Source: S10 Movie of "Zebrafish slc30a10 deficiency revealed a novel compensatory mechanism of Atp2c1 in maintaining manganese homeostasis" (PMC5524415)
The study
The authors used CRISPR/Cas9 to make zebrafish lines mutant for slc30a10. The human gene SLC30A10 encodes a manganese exporter and is mutated in an inherited manganese disorder. They expose wild-type and mutant embryos to manganese (MnCl2) and compare behaviour, brain and liver.

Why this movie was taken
It is one of a set of behaviour recordings of embryos with and without manganese. It shows a homozygous mutant (10-bp deletion line) kept in 250 µM Mn for 24 h from 5 days post-fertilization (dpf) and filmed at 6 dpf. Single panel, one embryo in view in the first and last frames, ordinary light under a stereo microscope. There is no fluorescent marker or stain; the colours are those of the animal and the lighting. In the escape test the tail is touched with a soft tip. Frame interval and scale are not given; many frames are repeats (about 184 distinct of 1694).

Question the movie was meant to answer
How does a manganese-exposed mutant embryo hold its body and move, and does it react when touched?

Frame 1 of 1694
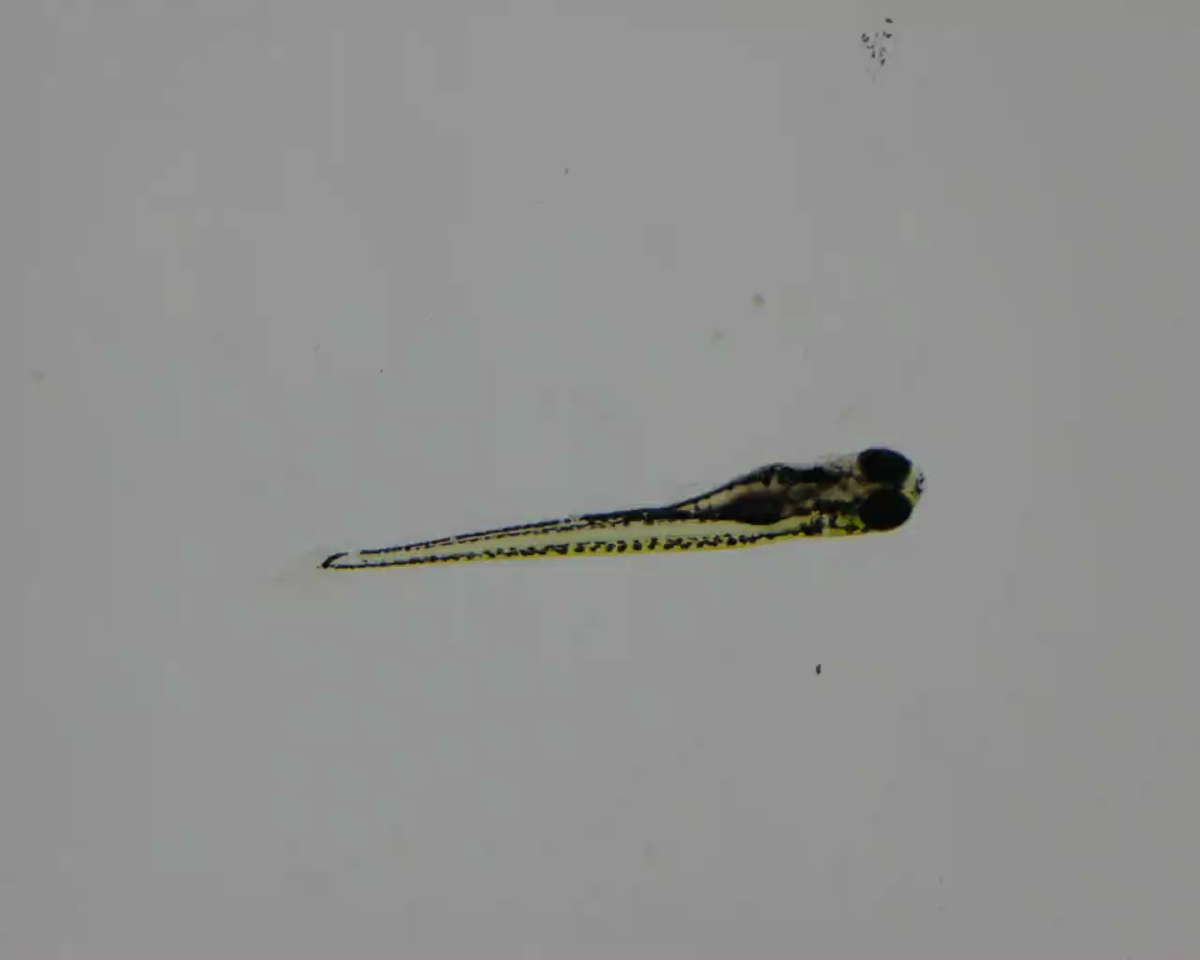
The animal is a 6-dpf zebrafish larva whose balance and escape circuits are being tested under manganese load. Slc30a10 normally pumps manganese out of cells; in humans, its loss lets the metal build up in liver and basal ganglia and disturbs movement. This mutant has had a day in high manganese, so its cells are probably overloaded, though nothing here reports the metal itself.

At this age a healthy larva rests back-up. Its inner-ear otoliths sense tilt, and vestibular circuits drive corrective swimming or a slight bend near the swim bladder that turns buoyancy into a righting force (PMC10006170). A tail touch excites somatosensory neurons, which recruit hindbrain reticulospinal cells, including the Mauthner neurons, and spinal motor neurons to bend the body within milliseconds.

The larva now rests tilted partway toward one side, roughly 30 degrees at the head judging by the spacing of its eyes: the belly bulges along one edge, the dorsal melanophore row has shifted toward the opposite edge, and both eyes still show. The trunk is straight, with well-formed pigment rows and eyes, so gross malformation does not explain the tilt. A dark oval above the gut lies where the swim bladder should be and is probably at least partly gas-filled, so impaired vestibular or motor control is more plausible than a missing bladder. One still cannot separate a lasting loss of posture from a passing roll, and no touch has been delivered yet.

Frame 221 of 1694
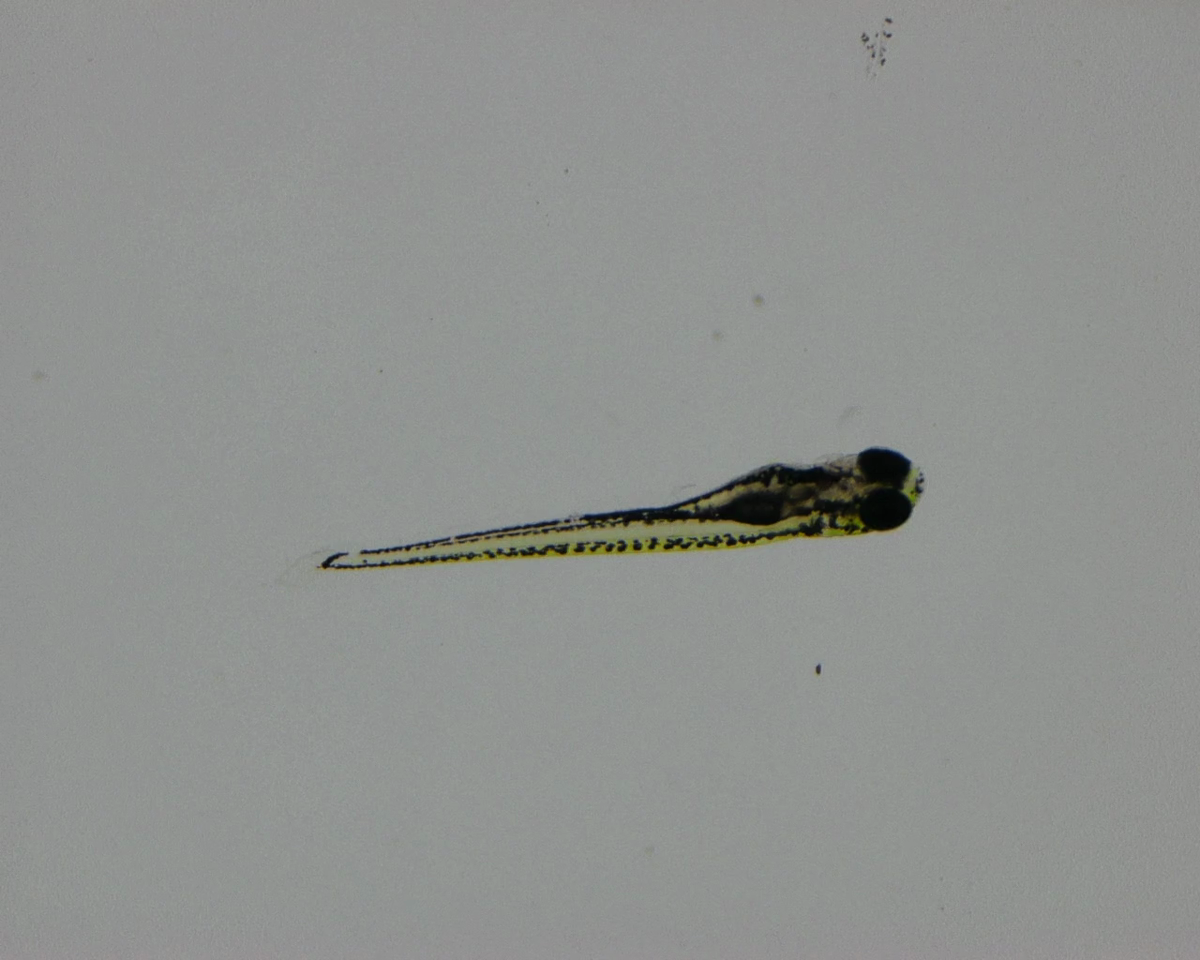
The larva makes no attempt to right itself: it lies in the same rolled posture throughout, with no tail beat, trunk bend or shift of the body axis. That makes a passing roll less likely and a sustained failure of postural correction more likely. In healthy larvae, a roll this large drives vestibulospinal neurons to produce righting movements, so the fault could lie in tilt sensing, central relay or motor output. Poor buoyancy could add to it, but would not by itself explain the absence of corrective effort.

The lack of swimming is weaker evidence, because larvae normally pause between bouts, the frame interval is unknown and many frames are repeats; brief or fine movements could be missed. The straight, uncurled trunk gives no sign of sustained one-sided muscle contraction. Nothing has touched the tail yet, so whether the escape pathway still works remains untested.

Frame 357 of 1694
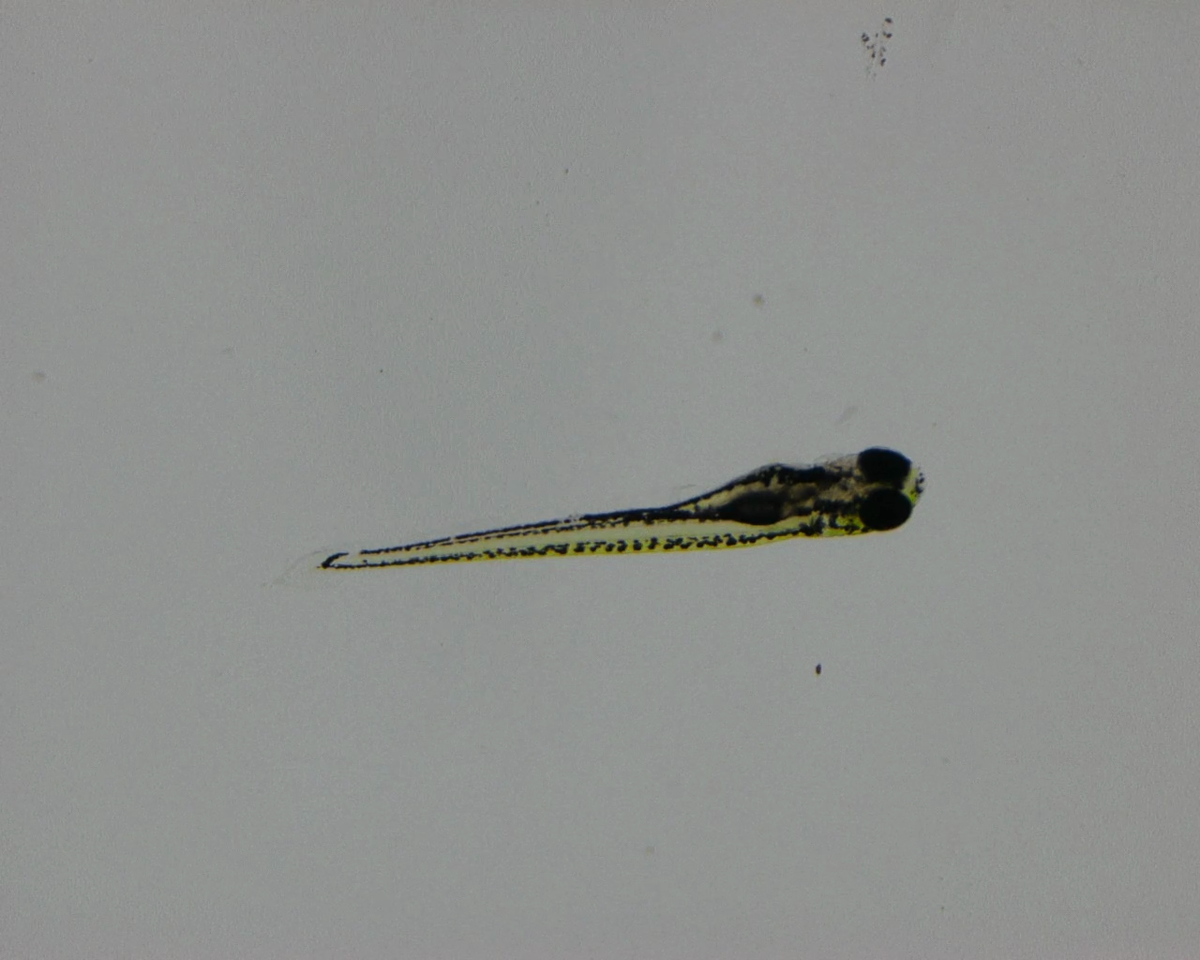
The larva still does not right itself or swim: its eyes, trunk and tail tip hold the same position throughout the interval. This strengthens the case for a lasting postural deficit, but does not show whether tilt sensing, central relay or motor output has failed. I also see no twitching or coiling, so there is no sign of overactive motor circuits, although frame sampling could miss brief jerks.

Reduced drive to spinal motor circuits is one possible explanation for the stillness; ordinary rest between swim bouts is another. The trunk remains translucent, without the widespread clouding typical of dying tissue, but I cannot make out a heartbeat to confirm its condition.

A faint, diffuse shading beside the tail in the last frame may be the out-of-focus touch tip approaching. No contact is visible, so the lack of movement still says nothing about touch sensation or escape.

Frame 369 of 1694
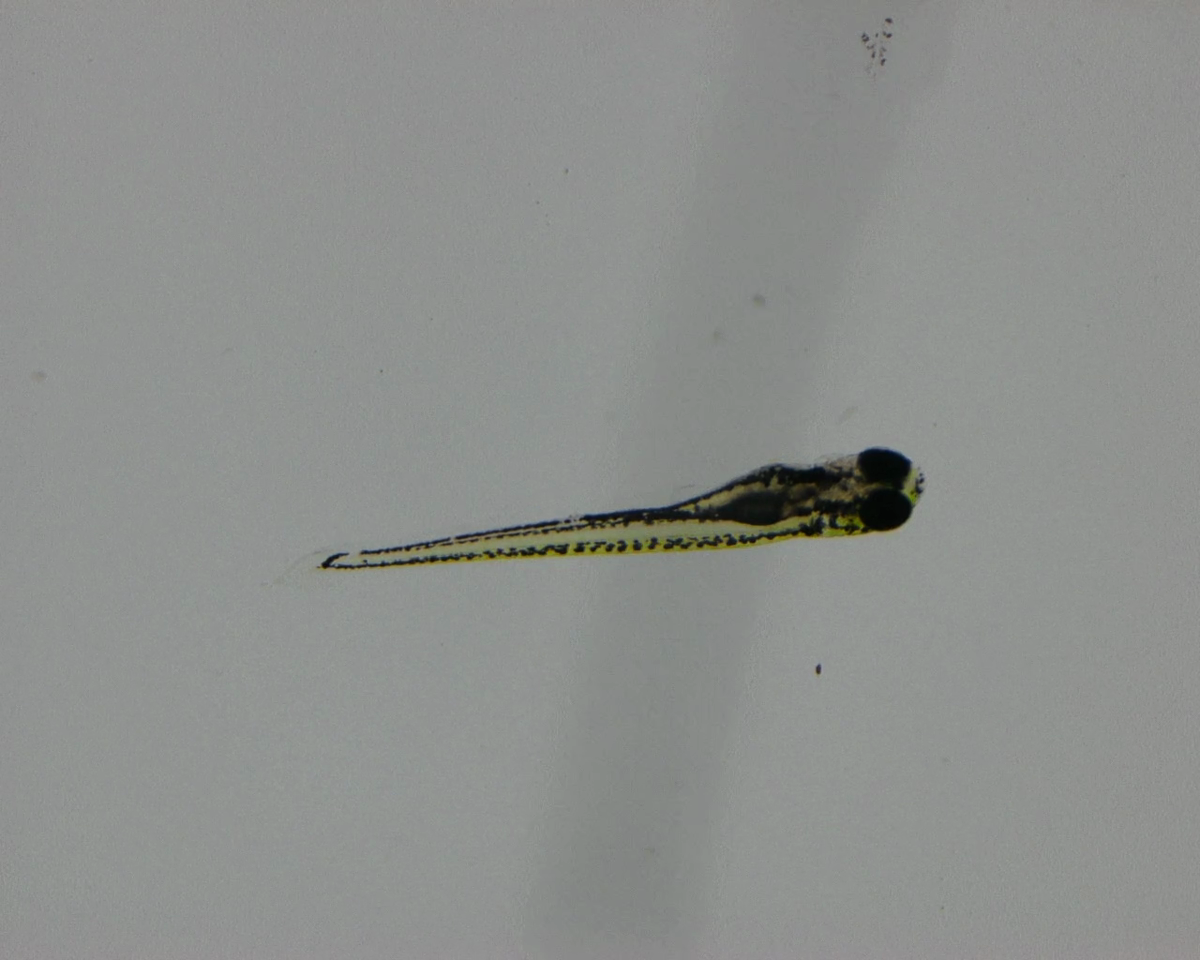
The larva stays tilted and motionless as the diffuse shadow of an out-of-focus object, probably the touch tool, falls across its trunk behind the head. The eyes, trunk and tail tip keep their positions, so neither a startle bend nor a righting movement is visible. This is not yet a failed escape: the object looks well out of the larva's focal plane, so the skin's somatosensory endings have probably not been touched.

Healthy larvae can respond to sudden darkening through retinal and tectal pathways, and to nearby water movement through lateral-line hair cells. Here the shading is weak and mostly misses the eyes, so the lack of response says little about vision or hindbrain escape neurons.

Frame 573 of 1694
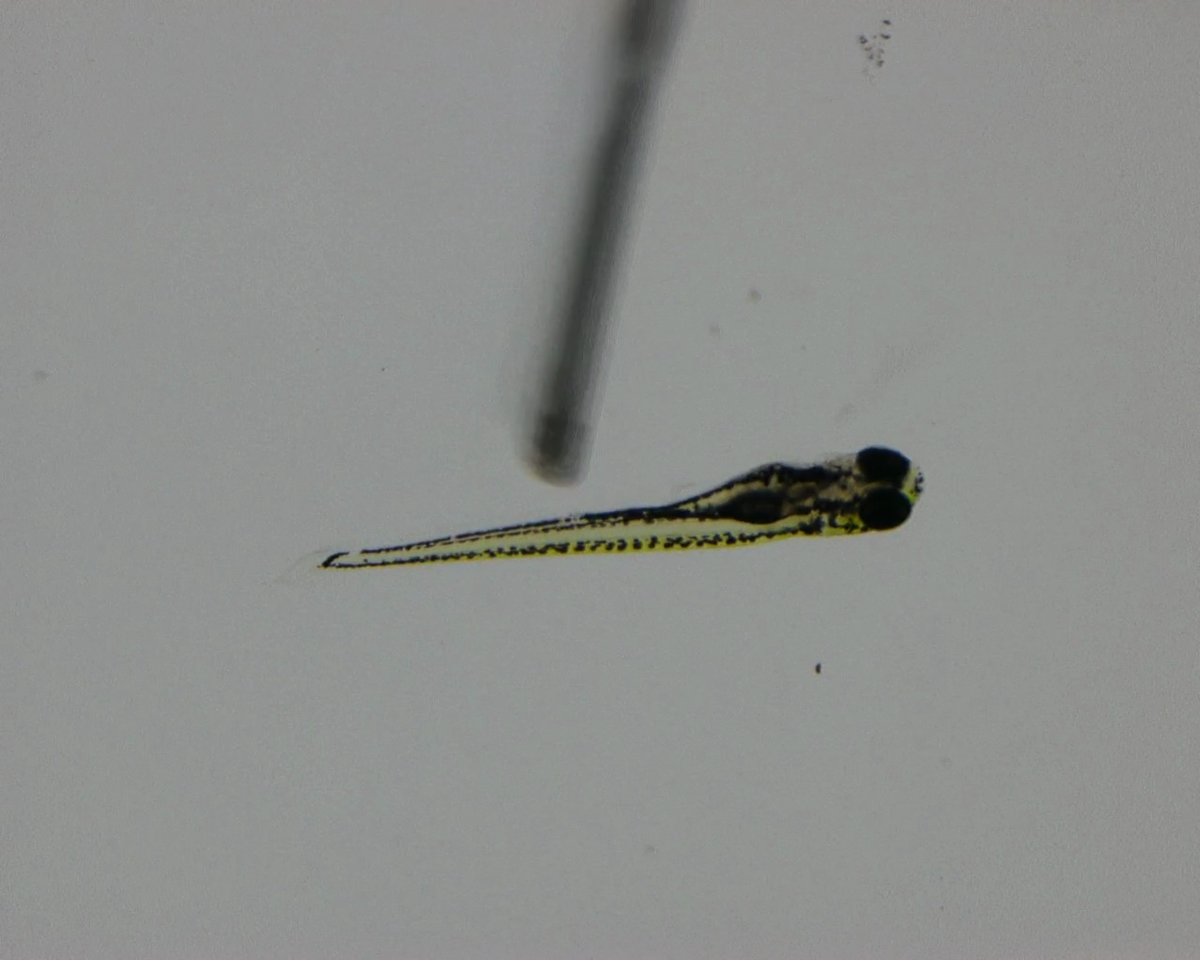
The larva's mid-trunk bows briefly toward the tool when the tip comes close to its belly-side edge, then settles back, and no swimming or righting follows. Around frames 496 to 502 the trunk and tail behind the gut rise toward the tip in a tent shape that peaks at the tool, while the head and tail tip stay nearly in place; as the tool pulls away the bow shrinks, and by frame 541 the straight, tilted posture has returned.

This is unlike a full escape, in which a healthy larva throws its head and tail into a C-shaped bend, then beats its tail and swims off. Movement toward the tip cannot be a push. A peak placed at the tool suggests that the trunk was drawn passively, by a brief stick to the tip or by water following it, and that notochord and muscle then sprang back. A weak contraction of the far-side muscle, which could also push the mid-trunk toward the tool, is not excluded, because touch-sensitive neurons can drive spinal motor neurons without a full hindbrain escape command. Blended frames hide how fast it happened.

The tool then lingers beside the belly-side edge without provoking further movement. That suggests low responsiveness, but clear contact is needed to call touch response lost.

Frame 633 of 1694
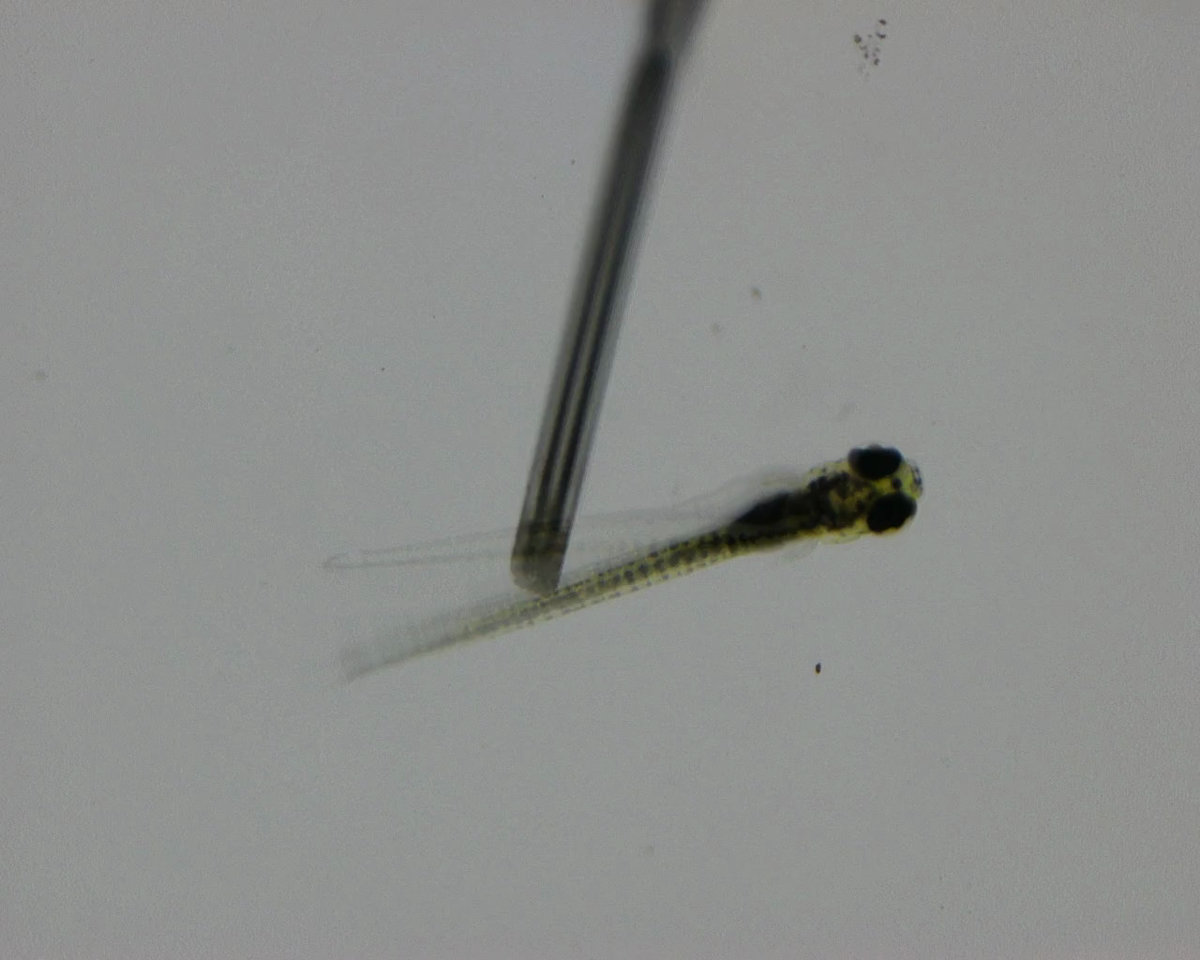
The larva's trunk and tail are now pushed aside, and no clear escape follows. The tool meets the belly-side edge behind the gut, and the tail swings away ahead of it, pivoting near the head. The mid-trunk bows first while the tail tip lags, as expected if the tool's force and water drag bend a compliant body. The trunk then straightens at its new angle, still beside the tool, with no C-bend, head turn or swim-off.

This is much stronger evidence of contact than before, so reduced touch responsiveness is more likely. It does not tell us whether skin sensory neurons, hindbrain escape cells, motor neurons or muscle are failing. A weak contraction could be hidden in the push, and blended frames could conceal a very fast bend.

The larva also rolls: its eyes now flank the head more evenly and the belly bulge is no longer in profile. The push probably turned it, but active righting cannot be excluded until the tool withdraws.

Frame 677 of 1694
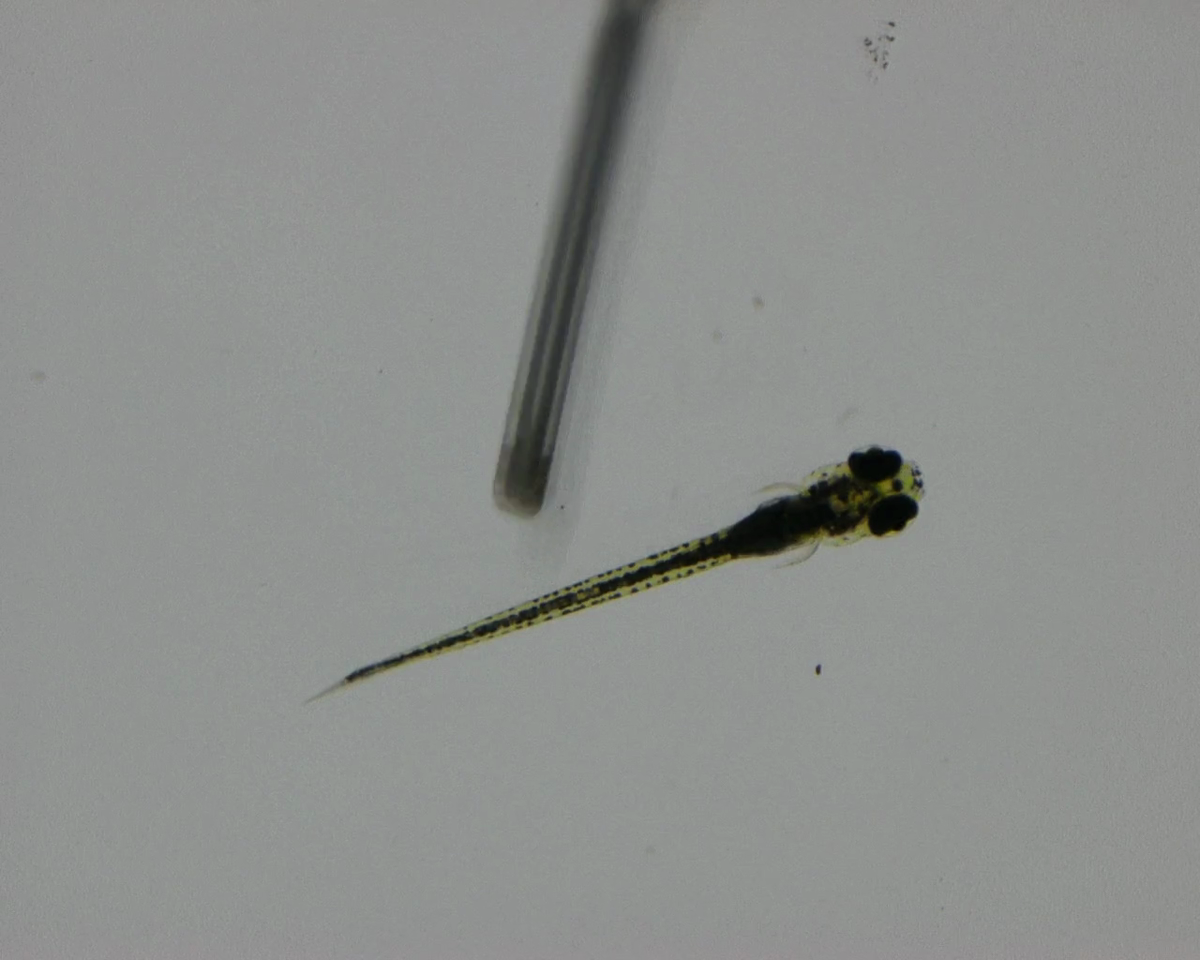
The larva stays where the contact left it: as the tool withdraws, it makes no C-bend, tail beat or swim-off. Its straight trunk keeps the new angle instead of springing back, so the push turned the whole body, not just the tail. A healthy larva at this age usually swims away from such a touch, so a weakened touch-to-motor response is more likely, although one contact cannot locate the fault and blended frames could hide a very brief twitch.

Posture has changed, however. The tilt has gone: the eyes and pectoral fins now flank the body evenly and the pigment rows look symmetrical, and this holds without the tool's support. The back most likely faces us, because the dorsal melanophore row has moved from near one edge to the midline and yellow pigment cells cover the head between the eyes. The larva therefore does not simply fall back into its earlier tilt, which weakens my idea of a fixed postural failure. Either vestibular circuits helped complete the turn, or the push rolled it passively into a stable position, so recovered balance remains unproven.

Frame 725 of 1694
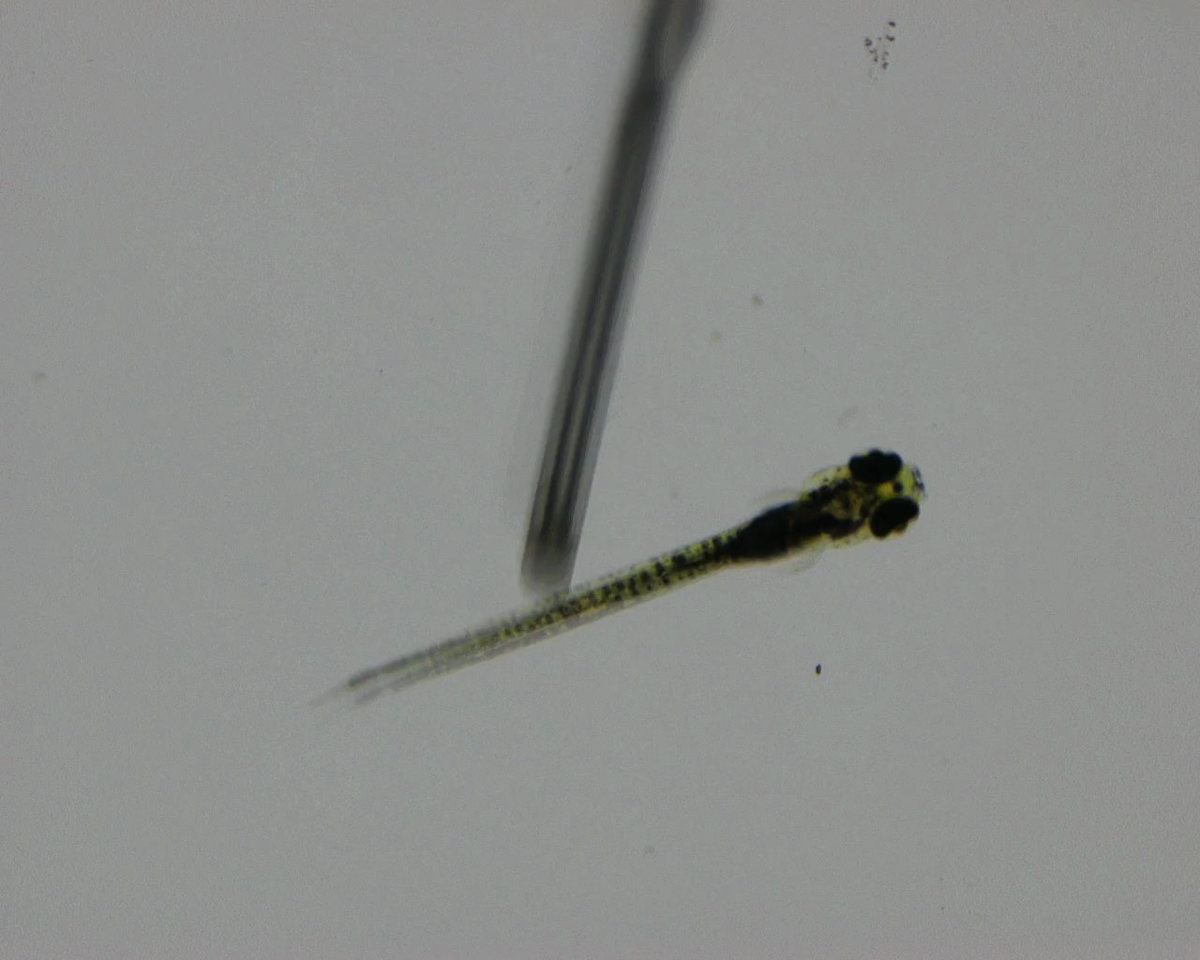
The larva receives a second, clear touch, and its tail yields without an escape so far. Before contact it held the symmetrical posture unsupported, with no fin strokes or tail beat visible, so the turned position is stable rather than momentary. That further weakens the idea that it must rest tilted, although stability against the dish floor would look the same as active vestibular balance.

The tip then meets the mid-tail flank, and the rear trunk and tail appear at two blended positions, the newer one displaced away from the tool, while the eyes barely move. Passive deflection explains this well: the force hinges a flexible tail about a nearly stationary head. Contraction of the opposite side's muscle could also carry the tail that way, but a Mauthner-driven C-bend would swing the head too, and none is visible. The contact has only just begun, so a delayed response remains possible.

